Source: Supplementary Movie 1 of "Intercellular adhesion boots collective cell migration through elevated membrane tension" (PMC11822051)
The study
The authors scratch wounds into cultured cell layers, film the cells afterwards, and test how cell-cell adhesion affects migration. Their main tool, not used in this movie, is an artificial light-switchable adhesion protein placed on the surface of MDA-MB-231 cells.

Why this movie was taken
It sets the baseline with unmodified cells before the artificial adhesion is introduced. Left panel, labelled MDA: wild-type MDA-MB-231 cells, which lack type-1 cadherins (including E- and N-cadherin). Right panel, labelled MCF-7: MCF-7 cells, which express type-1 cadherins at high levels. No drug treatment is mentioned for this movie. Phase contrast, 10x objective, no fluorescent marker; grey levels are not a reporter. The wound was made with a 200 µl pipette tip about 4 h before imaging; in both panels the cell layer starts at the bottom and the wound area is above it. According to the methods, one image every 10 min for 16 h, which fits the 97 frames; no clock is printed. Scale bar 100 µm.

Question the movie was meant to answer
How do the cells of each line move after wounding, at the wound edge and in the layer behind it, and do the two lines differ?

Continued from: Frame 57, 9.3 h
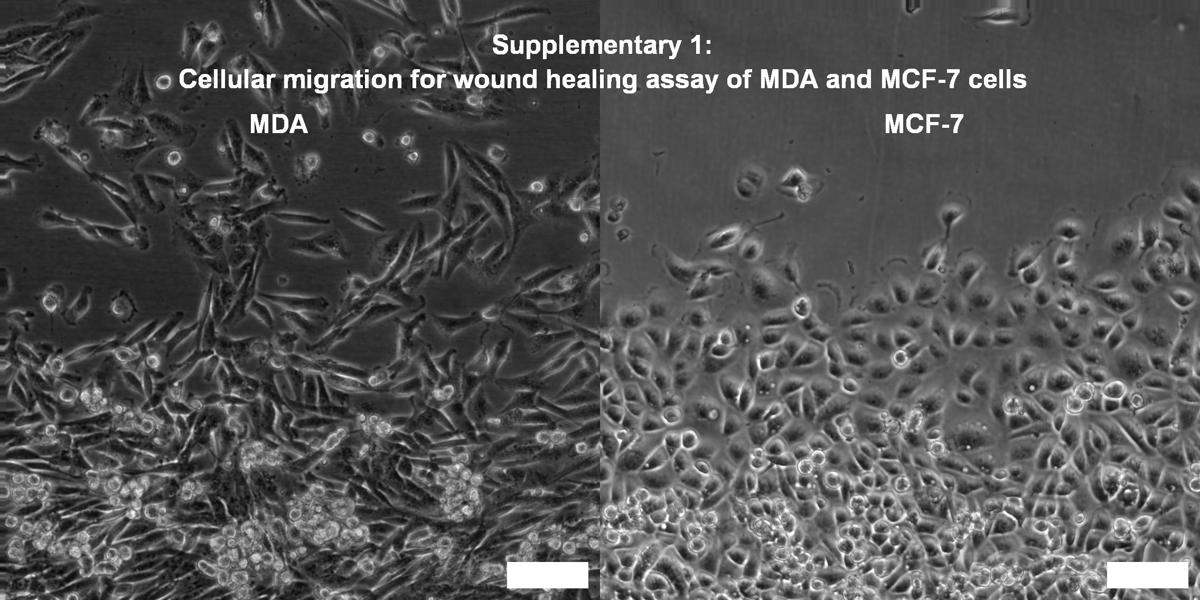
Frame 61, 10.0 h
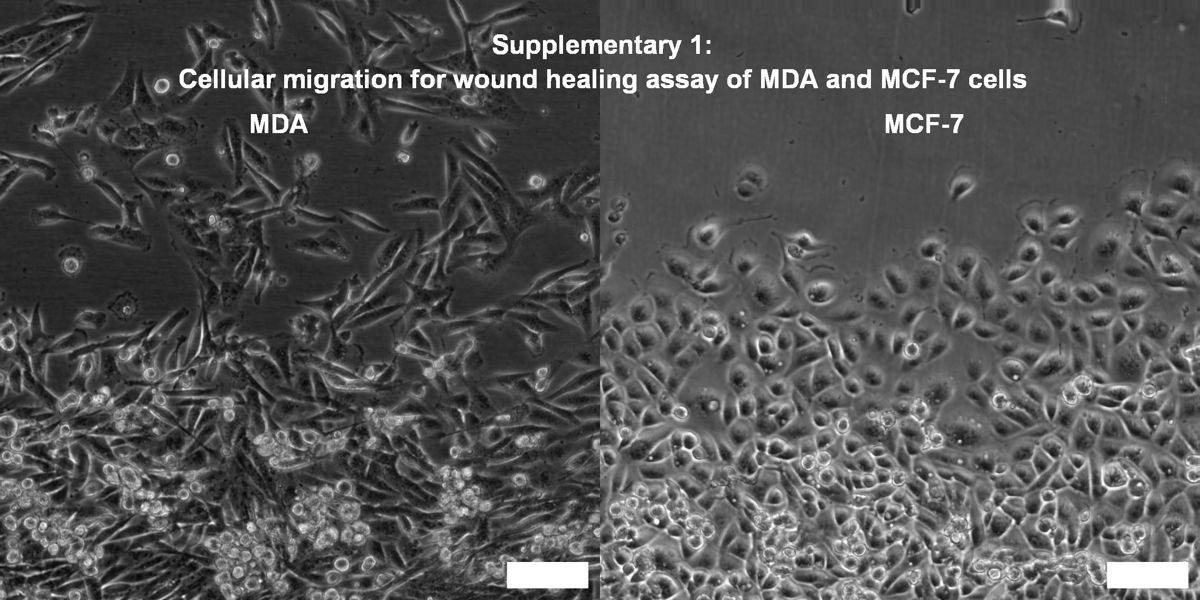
The MCF-7 sheet keeps advancing while exchanging cells with the wound in both directions. The tethered projection loses its stalk between 9.5 and 9.7 h, rounds, and ends as a single cell about 35 µm farther out, so a second front cell has escaped. Its pull, or weakened adhesion, probably exceeded what the thin link could hold. Meanwhile the isolated cell heading inward travels another 75-80 µm and nearly or actually meets the front, which gains roughly 10-25 µm and stays continuous.

The MDA cells thin their bridge again: by 10.0 h its base is largely one slender upright cell. In the neighbouring bay, single cells polarise independently. One extends a broad lamella and crawls about 50 µm outward, another edges back to the layer, and a third rounds by 9.7 h and respreads in place. Just behind the edge, a cell rounded from about 9.5 h is pinched by 10.0 h, probably in cytokinesis. The layer boundary itself barely advances.

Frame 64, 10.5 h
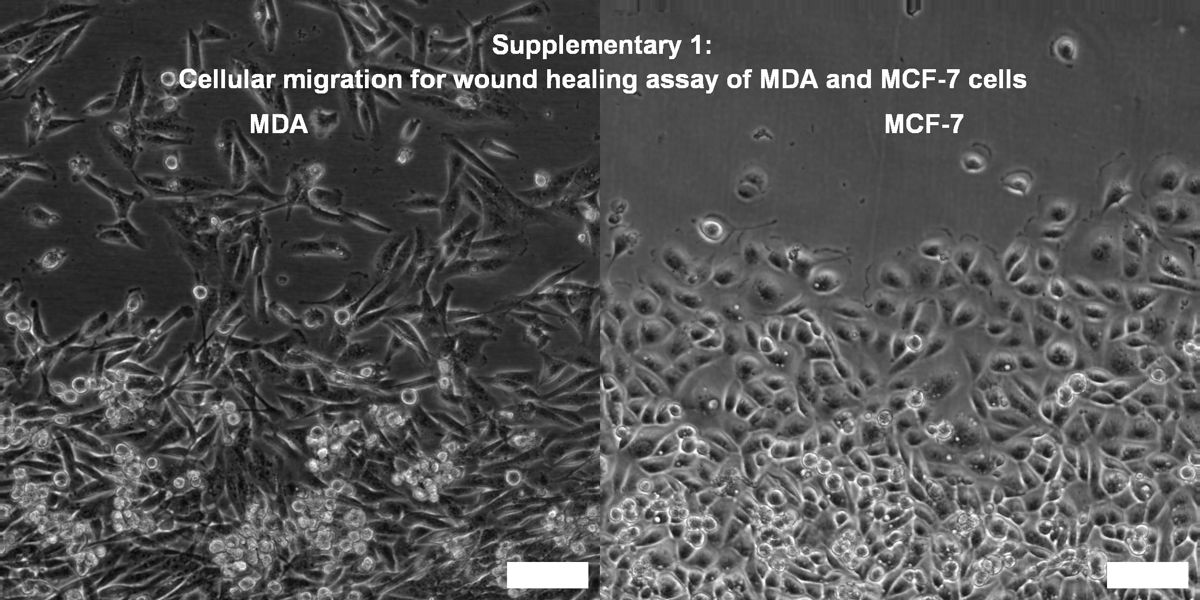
The MCF-7 sheet stays joined and gains perhaps 10-20 µm on its leading side, but sheds a third front cell. That cell moves away from its neighbour from about 10.3 h and ends some 45 µm farther out, near the cell that escaped last interval, which itself crawls about 30 µm onward. Escape therefore recurs at exposed projections, probably where few junctions oppose a front cell's traction. The first escaped cell, now just ahead of the front that has caught up with it, rounds by 10.5 h with its long trailing process still beside it; mitotic entry or rear release could explain this. An isolated cell farther out moves back toward the sheet, so single cells still share no direction.

The MDA bridge loses more of its base. Its slender upright cell persists until 10.3 h; by 10.5 h a round cell sits on a thin thread there, probably the same cell after adhesion loss or at mitotic entry. Nearby, a ruffled rounded body resolves into two cells, by separation or division, and the bay cell elongates against the layer edge, which hardly advances.

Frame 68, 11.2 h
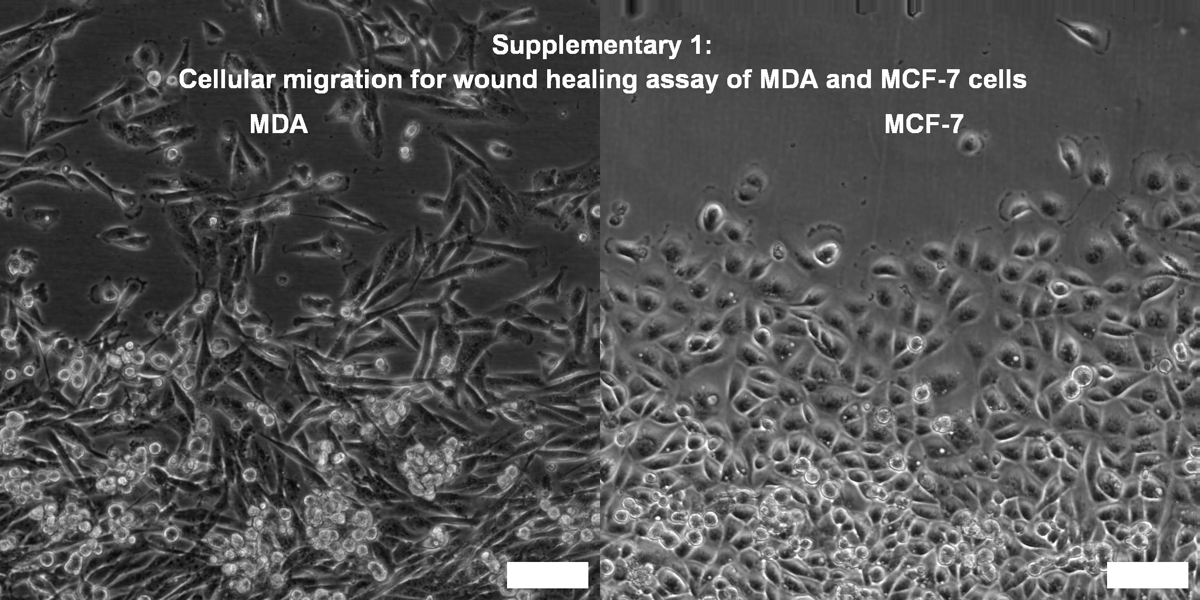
The MDA bridge regains cells at its base through division and crawling, not through a coordinated advance. The round cell on its thread stays round until 10.8 h and is a closely apposed pair by 11.0 h, so mitosis now explains its rounding better than adhesion loss. Spindle cells beneath turn upright and crowd toward the pair. Beside them, an edge cell fans out a broad lamella by 11.0 h while still drawn back to the layer, then loses that link and becomes compact and ruffled by 11.2 h. Its neighbours do not follow it as a group.

The MCF-7 sheet gains roughly 10-20 µm unbroken. One escaped cell crawls some 75 µm obliquely outward and ends beside a front cell that moves out about 40 µm, trailing a long thin tether. The resulting pairing could be contact or coincidence. Another front cell advances behind a crescent-shaped lamella. The first escaped cell, just ahead of the front, elongates and compacts without dividing, so shape change during migration now seems likelier than mitosis. A different front cell rounds up by 10.8 h yet keeps a broad lamella ahead of it, which also argues against mitosis, since mitotic cells usually withdraw their protrusions.

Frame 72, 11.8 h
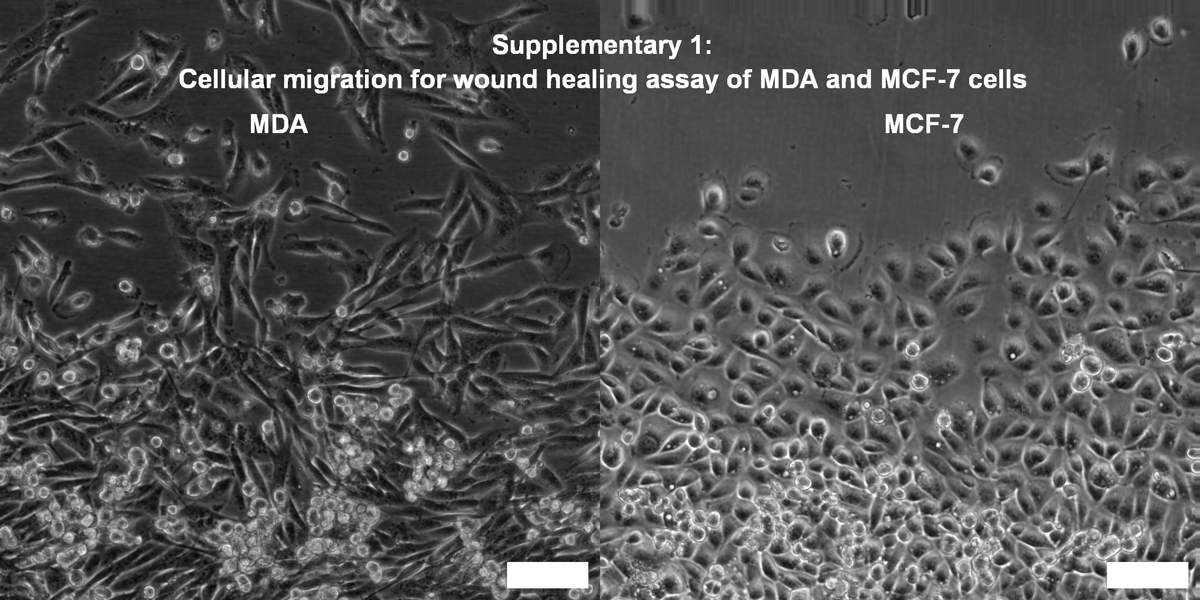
The MDA cells rebuild the base of their bridge from cells that spread individually. Several rounded cells beside the recent daughter pair stretch upright, so by 11.7-11.8 h spindle cells form a broader base where it had narrowed to a point. The daughters stay partly rounded among them. In the bay, the last drawn-out edge cell loses its link by 11.3 h and rounds, while its companion flattens beside it, and two overlapping wound cells slide apart until they lie end to end. Spindle cells stretch along the layer edge there, yet elsewhere the crowded zone fills outward by some 20-40 µm as cells spread into gaps.

The MCF-7 sheet gains perhaps 5-20 µm unbroken but sheds a fourth front cell: the one with the crescent lamella moves about 55 µm outward and ends close to an isolated cell. The pairing farther along persists, the two cells pressed flat against each other, which makes coincidence less likely. The long tether stretches to roughly 65-70 µm without snapping, suggesting a strong residual attachment, though whether to neighbours or substrate is unclear. Behind the front, a flattened cell beside two round ones gives way within 10 min, by 11.3 h, to a granular, blebbing body: probably a dying cell, while its neighbours stay joined around it.

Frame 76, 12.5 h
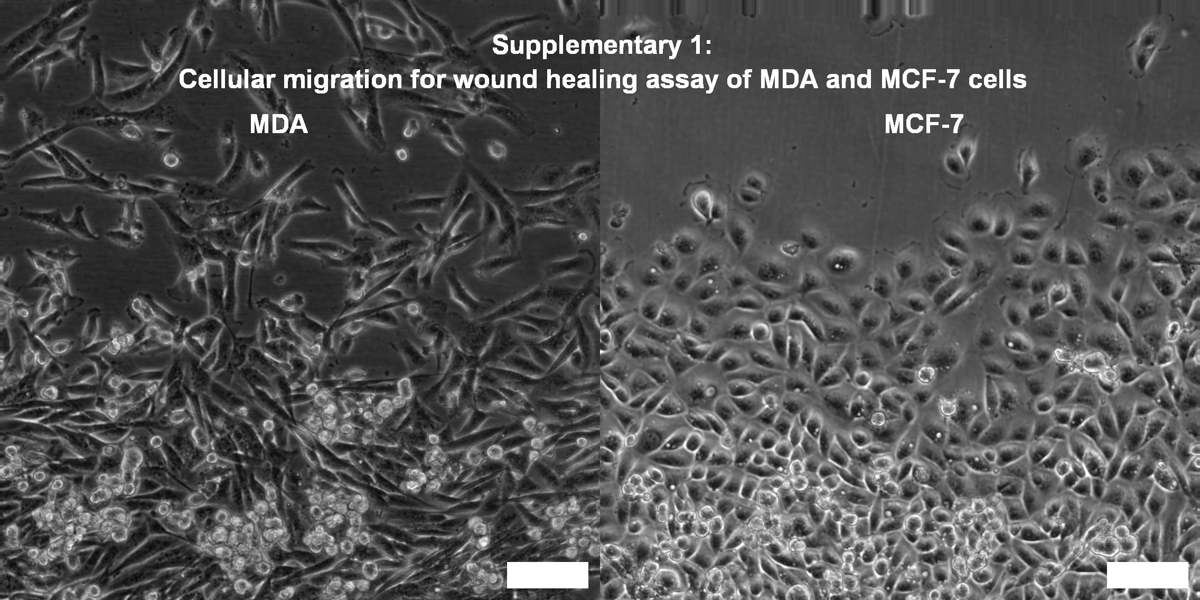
The MDA cells are thinning their bridge again soon after rebuilding its base. One upright cell rounds by 12.0 h, leaving a thin tail that persists to 12.5 h, while the other keeps only a slender connection to the layer. Beneath them, spindle cells converge on the base without moving outward together, and the slanted stream alongside loosens, with a wider cell-free patch near its root. Traction by separately polarised cells probably stretches these contacts faster than they can strengthen. Nearby, a long-rounded edge cell becomes two-lobed by 12.5 h, possibly dividing.

The MCF-7 sheet stays continuous, gaining only about 5-20 µm. A bright, rounded front cell flattens back into it between 12.0 and 12.5 h, and an upright front cell reaches toward the recently escaped one, so the sheet is recovering outliers. The pairing near the long tether separates to roughly 70 µm, which weakens my earlier case for lasting contact. Two distant cells meet by 12.0 h, then form one elongated outline, perhaps by overlapping.

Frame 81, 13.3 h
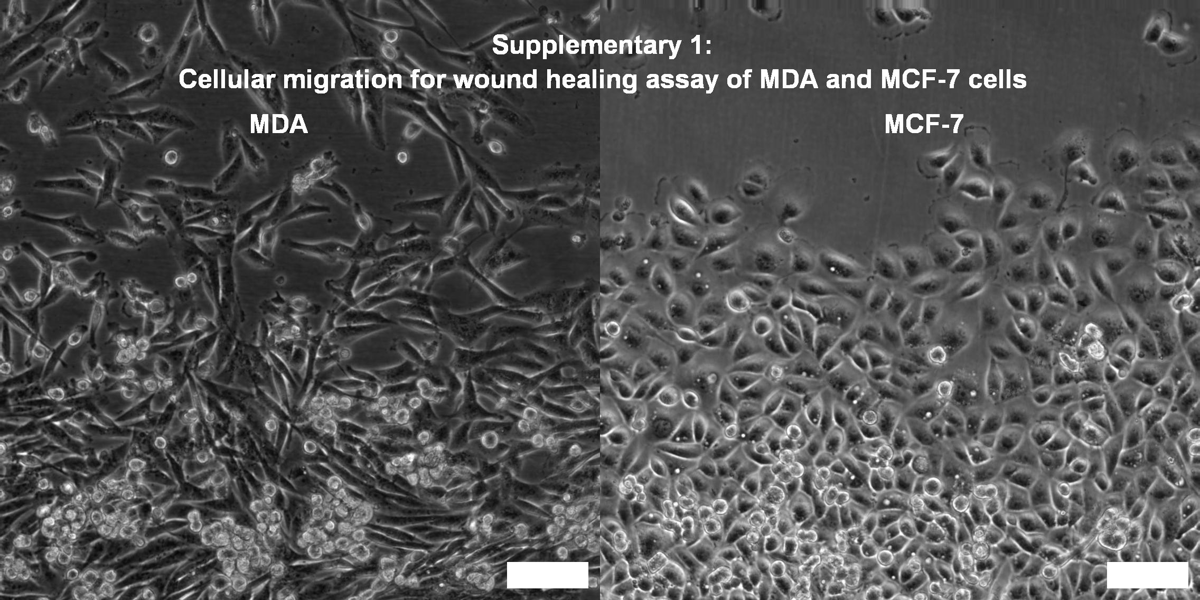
The MDA cells restore much of their bridge once more, through individual spreading and probably a division. The upright cell that had rounded on a thin tail becomes two apposed round bodies by 12.7 h, so mitosis now explains its rounding better than contact loss. The tail lasts until about 13.0 h, then disappears as ruffled, spreading cells occupy the spot. Beside it, the remaining upright cells broaden and reach the crowded base, making a thicker column by 13.3 h. Such reversibility suggests contacts that form readily but are not maintained. Neighbouring edge stretches hardly advance.

The MCF-7 sheet stays continuous but its connected front scarcely moves, gaining perhaps 0-10 µm once a brief field shift of about 10 µm at 13.3 h is set aside; its outline grows mainly where outliers rejoin. Two escaped cells converge from about 13.0 h and, with further cells, form a compact group of four just ahead of the front, probably through renewed adhesion, though junctions cannot be seen. Elsewhere another front cell moves some 35 µm outward behind a broad lamella. The distant elongated outline resolves into two cells again, supporting overlap, and more cells with lamellae facing this sheet appear at the far side of the wound, probably from the opposite margin. The long tether persists, but shorter.

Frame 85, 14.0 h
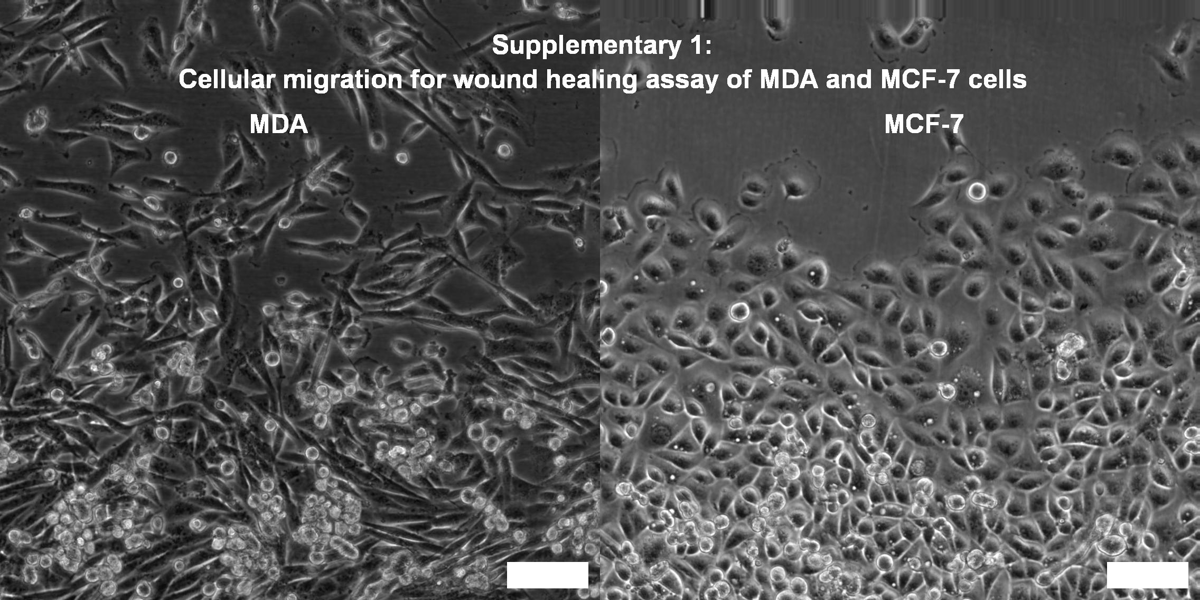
The MDA cells keep their restored bridge for now. Its upright column persists, and slender cells spread along its flank from about 13.5 h, although the previous base disappeared within a similar time. Beneath it, spindle cells still converge in a fan at 13.7 h; by 13.8 h a clump of rounded cells occupies that point, too abruptly for many divisions, so loosely attached cells probably settled there or several retracted together. In the adjoining bay, spindle cells elongate side by side toward the wound by 13.8-14.0 h, consistent with contact guidance, but the layer edge barely advances.

The MCF-7 sheet advances unevenly: its leading sides gain perhaps 5-15 µm, while the central bay stalls. The bay only appears to recede, because the field settles back by about 10 µm at 13.5 h. One cell of the compact group rounds by 13.5 h and stays round, probably in mitosis, as another stretches outward and the front closes up behind them. The long tether is no longer distinct by 14.0 h, with its cell close to the sheet. Elsewhere a trailing process thins and disappears, leaving its cell detached beside another outlier.

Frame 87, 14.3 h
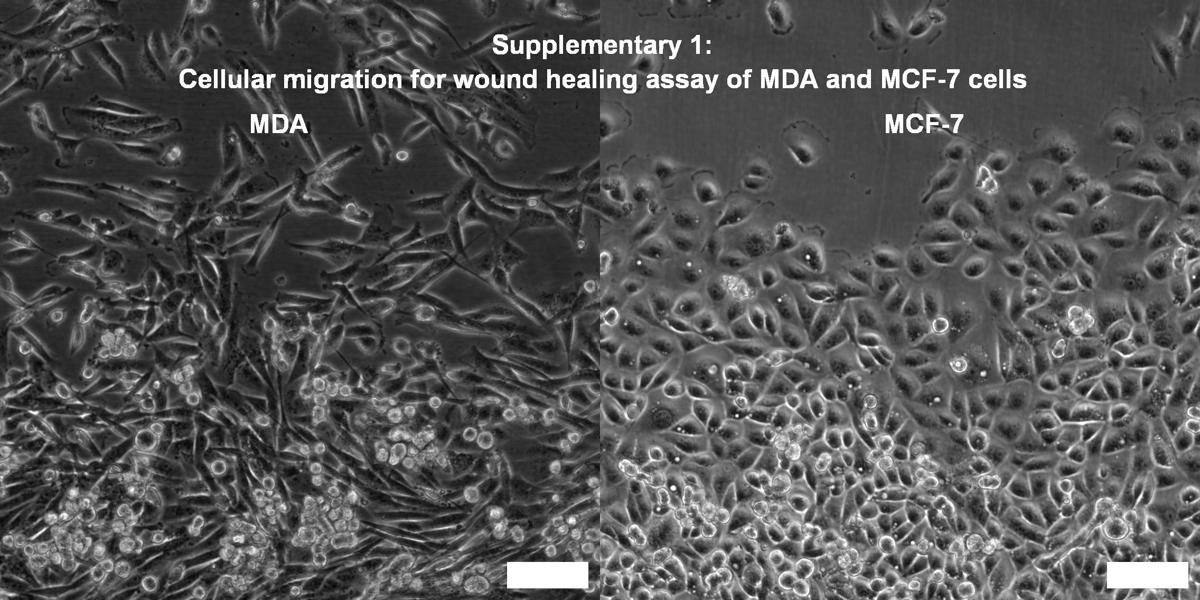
The MCF-7 sheet holds together while cells within it change state, and its front hardly advances. Wound debris and deep cells jump together by roughly 20 µm at 14.2 h, so most of the apparent gain is a field shift. Just behind the front, a smooth cell that has been round throughout this interval becomes granular and lobed by 14.3 h. Such fast blebbing fits the start of cytokinesis after a mitotic rounding, but death is not excluded. Its neighbours stay joined around it. In the front group, the round cell likewise becomes lobed by 14.2 h, consistent with division but not yet clear daughters. One of the two neighbouring outliers crawls some 20-25 µm outward and elongates, leaving its partner behind.

The MDA cells keep their upright bridge. The clump of rounded cells lying beside its base grows and tightens by 14.2 h, probably as loose cells gather onto it, and the layer edge gains little. Deeper in the layer, one cell rounds within 10 min, by 14.3 h, into a sphere about twice as wide as its rounded neighbours, possibly a polyploid cell entering mitosis or losing adhesion.

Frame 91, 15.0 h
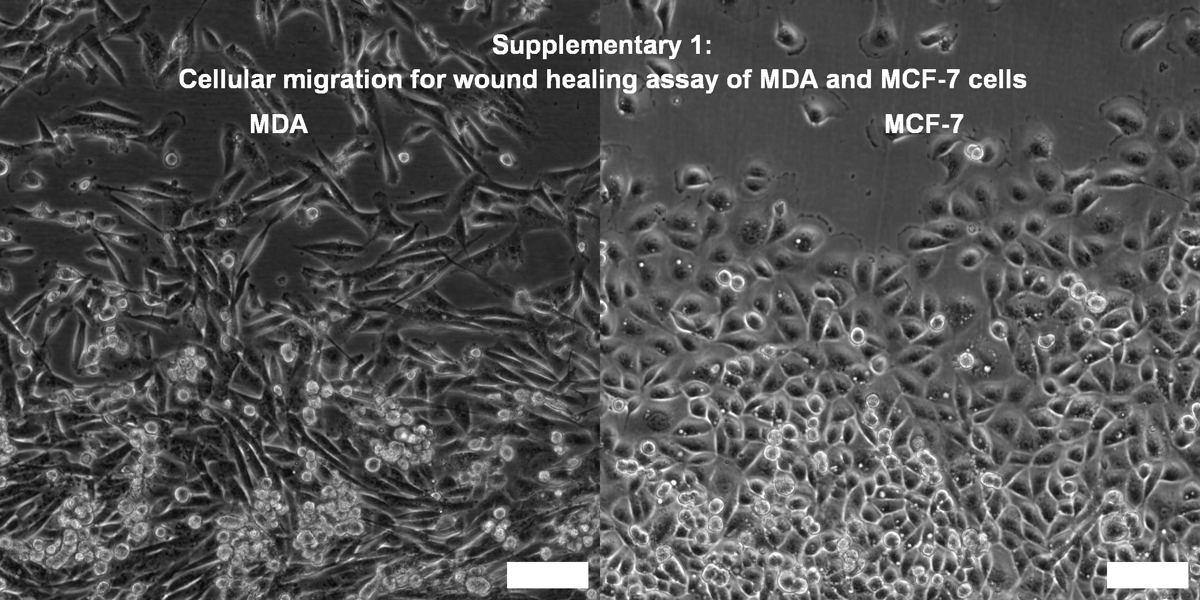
The MCF-7 sheet completes divisions at its edge while it creeps forward. The granular, lobed cell just behind the front stretches by 14.5 h and is two apposed round cells from 14.7 h, so that blebbing was cytokinesis. The lobed cell in the front group likewise becomes a pair by 14.5 h, and both partners are still round at 15.0 h, partly overlapping. The front remains continuous and gains only about 5-20 µm, whereas the elongated outlier crawls roughly 45 µm outward, so release from neighbours can still allow faster movement. Several cells that came from the far side of the wound now spread lamellae there, so the gap is probably closing from both margins.

The MDA cells keep their bridge and reshuffle around it. The compact clump beside its base loosens from 14.5 h into a string of rounded cells, while the neighbouring clump tightens; such quick turnover fits weak adhesion. Deeper, the very large round cell breaks into a blebbing mass by 15.0 h, probably dying or dividing abnormally. On the bridge's flank, an upright spindle cell meets a slanted one end to end by about 14.8 h, yet the layer edge barely advances.

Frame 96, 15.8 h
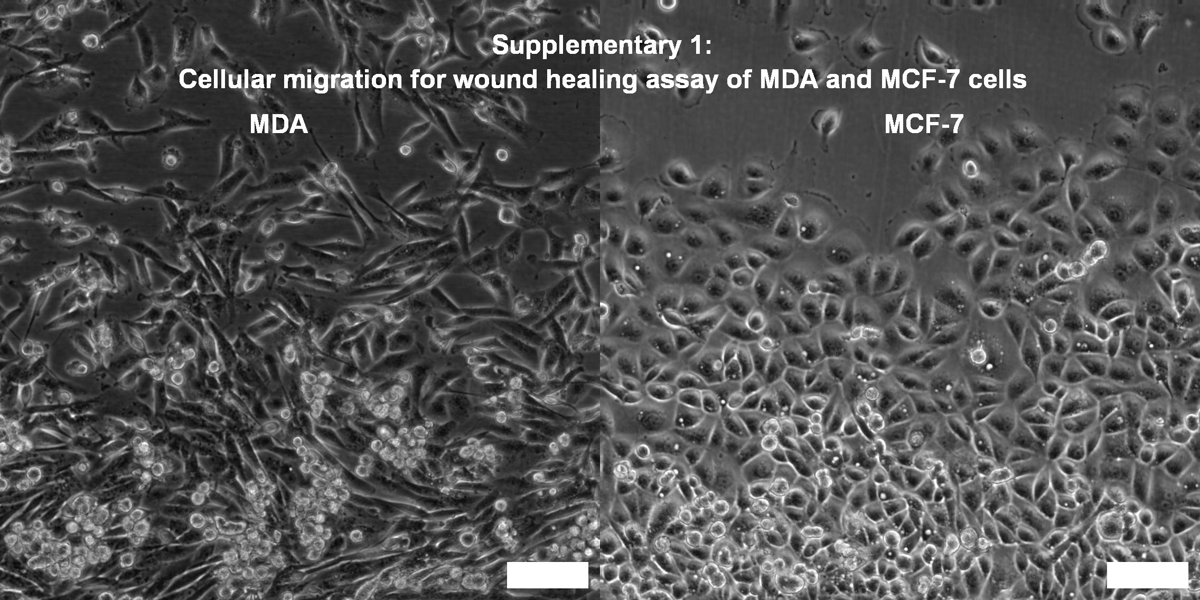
The MCF-7 sheet takes its new daughter cells back into the layer while its front holds together. Of the apposed pair just behind the edge, one partner has flattened by about 15.3 h and the other stays round until 15.7 h, then respreads by 15.8 h, as expected after division. In the front group, one daughter spreads by 15.7 h and the other has not yet. The leading parts gain only about 5-10 µm, but the central bay closes by roughly 25-30 µm, so the lagging stretch now catches up. A cell leaving the front group crawls some 50 µm, mostly parallel to the edge, between 15.3 and 15.8 h and ends teardrop-shaped. Lone cells can thus still outpace the sheet without sharing its direction.

The MDA cells spread individually along the bridge, so its upright column splays into a looser fan and the adjoining bay looks more occupied. Behind it, the rounded clump becomes an arc, loosens by 15.3 h and regroups by 15.5 h, consistent with weak attachment. Spindle cells beneath keep their local alignment but do not advance as a front.

